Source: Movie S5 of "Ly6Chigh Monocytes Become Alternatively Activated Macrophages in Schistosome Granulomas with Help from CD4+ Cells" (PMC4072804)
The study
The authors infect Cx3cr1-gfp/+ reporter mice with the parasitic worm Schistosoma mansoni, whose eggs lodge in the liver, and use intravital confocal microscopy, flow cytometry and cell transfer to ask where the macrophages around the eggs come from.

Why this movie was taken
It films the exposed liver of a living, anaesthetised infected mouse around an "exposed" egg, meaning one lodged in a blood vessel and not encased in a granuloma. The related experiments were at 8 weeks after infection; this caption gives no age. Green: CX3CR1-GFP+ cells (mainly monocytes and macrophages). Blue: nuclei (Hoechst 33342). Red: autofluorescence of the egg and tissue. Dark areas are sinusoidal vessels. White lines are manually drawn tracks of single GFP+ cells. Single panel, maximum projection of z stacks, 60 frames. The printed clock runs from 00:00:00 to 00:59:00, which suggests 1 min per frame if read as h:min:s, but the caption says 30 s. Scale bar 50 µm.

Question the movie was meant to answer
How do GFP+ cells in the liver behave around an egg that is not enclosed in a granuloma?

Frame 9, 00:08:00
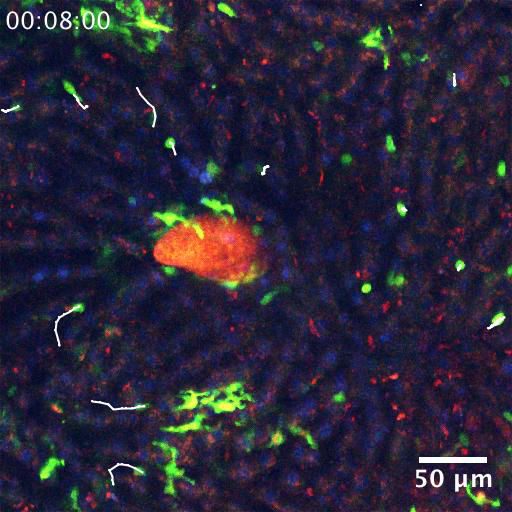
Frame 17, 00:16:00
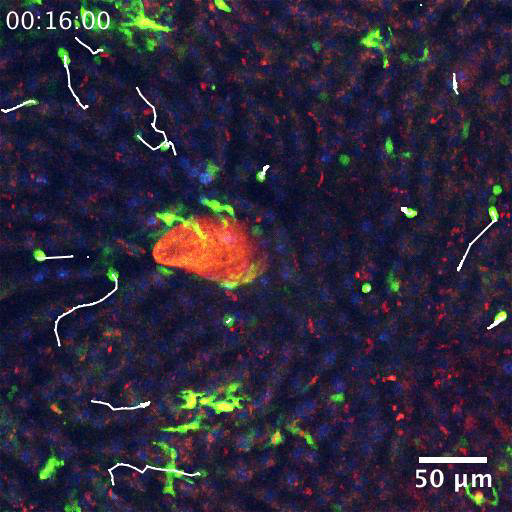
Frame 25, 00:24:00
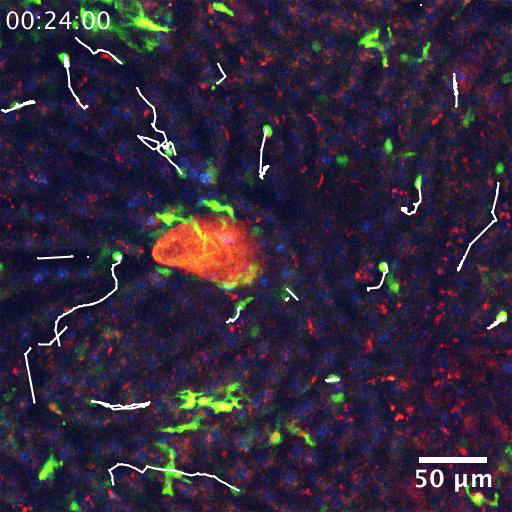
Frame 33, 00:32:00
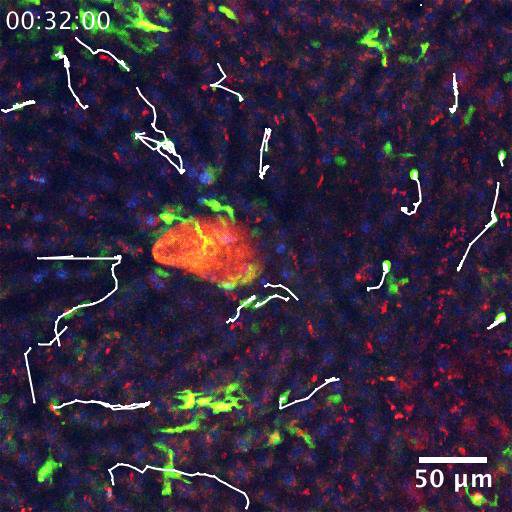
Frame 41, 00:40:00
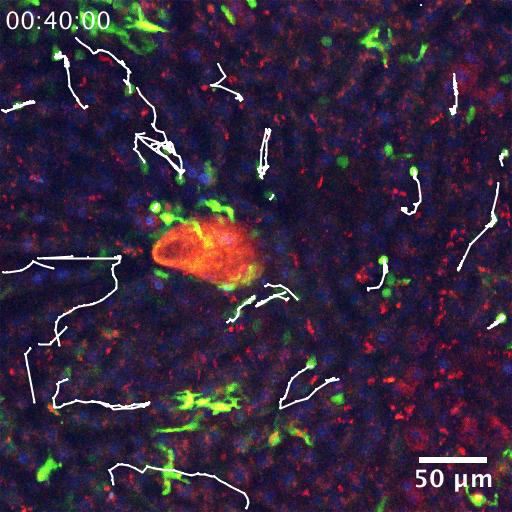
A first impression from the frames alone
The fastest GFP+ cell movements all head away from the egg, while approaches are slow. Seen: the left crawler takes about 20 frames to reach the tip, then covers about 40 µm outward within about one frame; an earlier cell in that vessel also moves fast outward. The cell above right runs about 30 µm outward in about 3 frames (19–22) but takes about 7 frames (31–38) to retrace the path inward. One of the upper-left pair retreats about 40 µm around frames 29–31 after a slower approach. The tailed cell, the far-right runner and a far-left cell (21–24) also sprint outward. The clearest inward runs reach roughly 8 µm per frame or less. Known: patrolling monocytes can crawl with or against flow. Inference: if the egg sits in a portal branch, blood leaves through these sinusoids, so outward moves could be flow-assisted and inward moves upstream crawling. The egg region would then be reached by effort and left easily, which would explain brief visits without any repellent signal.

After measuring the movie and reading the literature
Rare fast hops run one way through sinusoids
Near one schistosome egg, 4 or 5 of the 8 monocytes that made unusually fast moves went away from the egg and none went clearly toward it, while ordinary crawling was equally fast both ways; a healthy liver shows similar outward hops with no egg, so blood flow, which was not measured, may explain them better than the egg.

The explanation offered, flow-assisted exit and upstream approach, needs a flow tracer and knowledge of which vessels bring blood in. No movie of this paper has either, so that part is untested.

Green cells around this exposed egg mostly creep along sinusoids; a few hop tens of micrometres between frames. The hops are real and drift is negligible. In the vessel left of the egg's tip one cell covers 21 then 24 µm outward, and the crawler that reached the tip jumps about 40 µm out. The cell above right goes 27 µm out in two frames and returns at about 4 µm per frame. Two more outward jumps start 122 and 160 µm from the egg. Eight cells make a step above 12 µm: four, or five depending on how the egg is measured, go outward, none clearly inward, the rest sideways. That is suggestive only.

The broader wording fails. Ordinary steps have the same speed both ways (medians 3.7 and 3.7 µm, p=0.40; no clear difference by independent tracking). Inward runs reach 11.5 µm. The upper-left 'retreat' mixes two cells. Measured from the best-fitting sinusoid centre and not the egg, two fast cells run inward.

The informative comparison is the uninfected liver, Movie S2. From its radial sinusoid centre, six of seven fast cells hop outward and none inward, with visible hop, stall and second hop in one cell. But about a quarter of all possible centres would give a result as good, and track-free matching includes a few inward pairings, so this shows hops without an egg more firmly than it shows their origin. Two other exposed-egg movies, S3 and S6, have no such hops; the granuloma movie S4 has them both ways.

The egg is therefore not needed, and there is no case for a repellent. Brief loss of grip and carriage by flow is my best reading, at 55%; chance is the main rival. 'Effortful approach, easy exit' stays a conjecture, since a radial pattern can also mark an outflow vein.

The paper reports rapid transit and slow crawling and never splits speed by direction. The nearest paper opened, a review, already describes patrolling with or against flow and detachment. What is left is a small new case: one-way hops beside two-way crawling in liver sinusoids. A bead or plasma tracer in the same field would decide it.

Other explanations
1. Chance plus selection of a few events (28%). For: 8 fast cells, p=0.06-0.13, two of the outward ones >120 µm away, broad set of compatible centres in S2. Against: S2 was not chosen by the first reader and has 0 inward of 7 cells.
2. Active fast movement, possibly upstream (9%). For: flow unmeasured. Against: above the quoted crawling range; jump-stall pattern.
3. Egg-derived repellent or loss of adhesion (4%). For: the crawler left after pausing at the tip. Against: similar hops with no egg (S2), none near exposed eggs in S3 and S6.
4. Identity swaps between frames (4%). Shown for the upper-left pair. Against for the left vessel: a cell vanishes and one of equal brightness (125, 118) appears in the same lumen.

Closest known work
Nearest: PMC5742122 (opened), review: patrolling occurs with or against flow, mostly independent of it in microvessels, downstream-biased in arteries; most plaque patrollers eventually detach and are carried away. Left as new: rare one-way hops alongside two-way crawling in liver sinusoids, without flow proof.
PMC4072804 (source, opened): same cells, rapid transit and crawling; no directional speed comparison.
PMC10651737 (opened): review of upstream migration; says no work to date shows monocytes going upstream on endothelium. Flow is unmeasured here.
PMC7527534 (opened): iNKT cells crawl sinusoids without directional bias; different cell, hops not treated.
PMC6527389 (abstract only): T cells upstream in vitro.
PMC1073691: not available.

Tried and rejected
General outward/inward speed difference: rejected by two methods. Inward excess of new track pieces (144 vs 93): not used; new-ink extraction omits retraced steps and GFP tracking does not show it (63 vs 72). First automatic tracking: largest steps were mostly switches inside sessile clusters; masked. S2 listing with a masking error: discarded, redone. Upper-left sprint: two cells. Egg as the sinusoid centre: not supported. Centre-choice check: S2 result tolerates many centres, so it does not pinpoint the vessel.

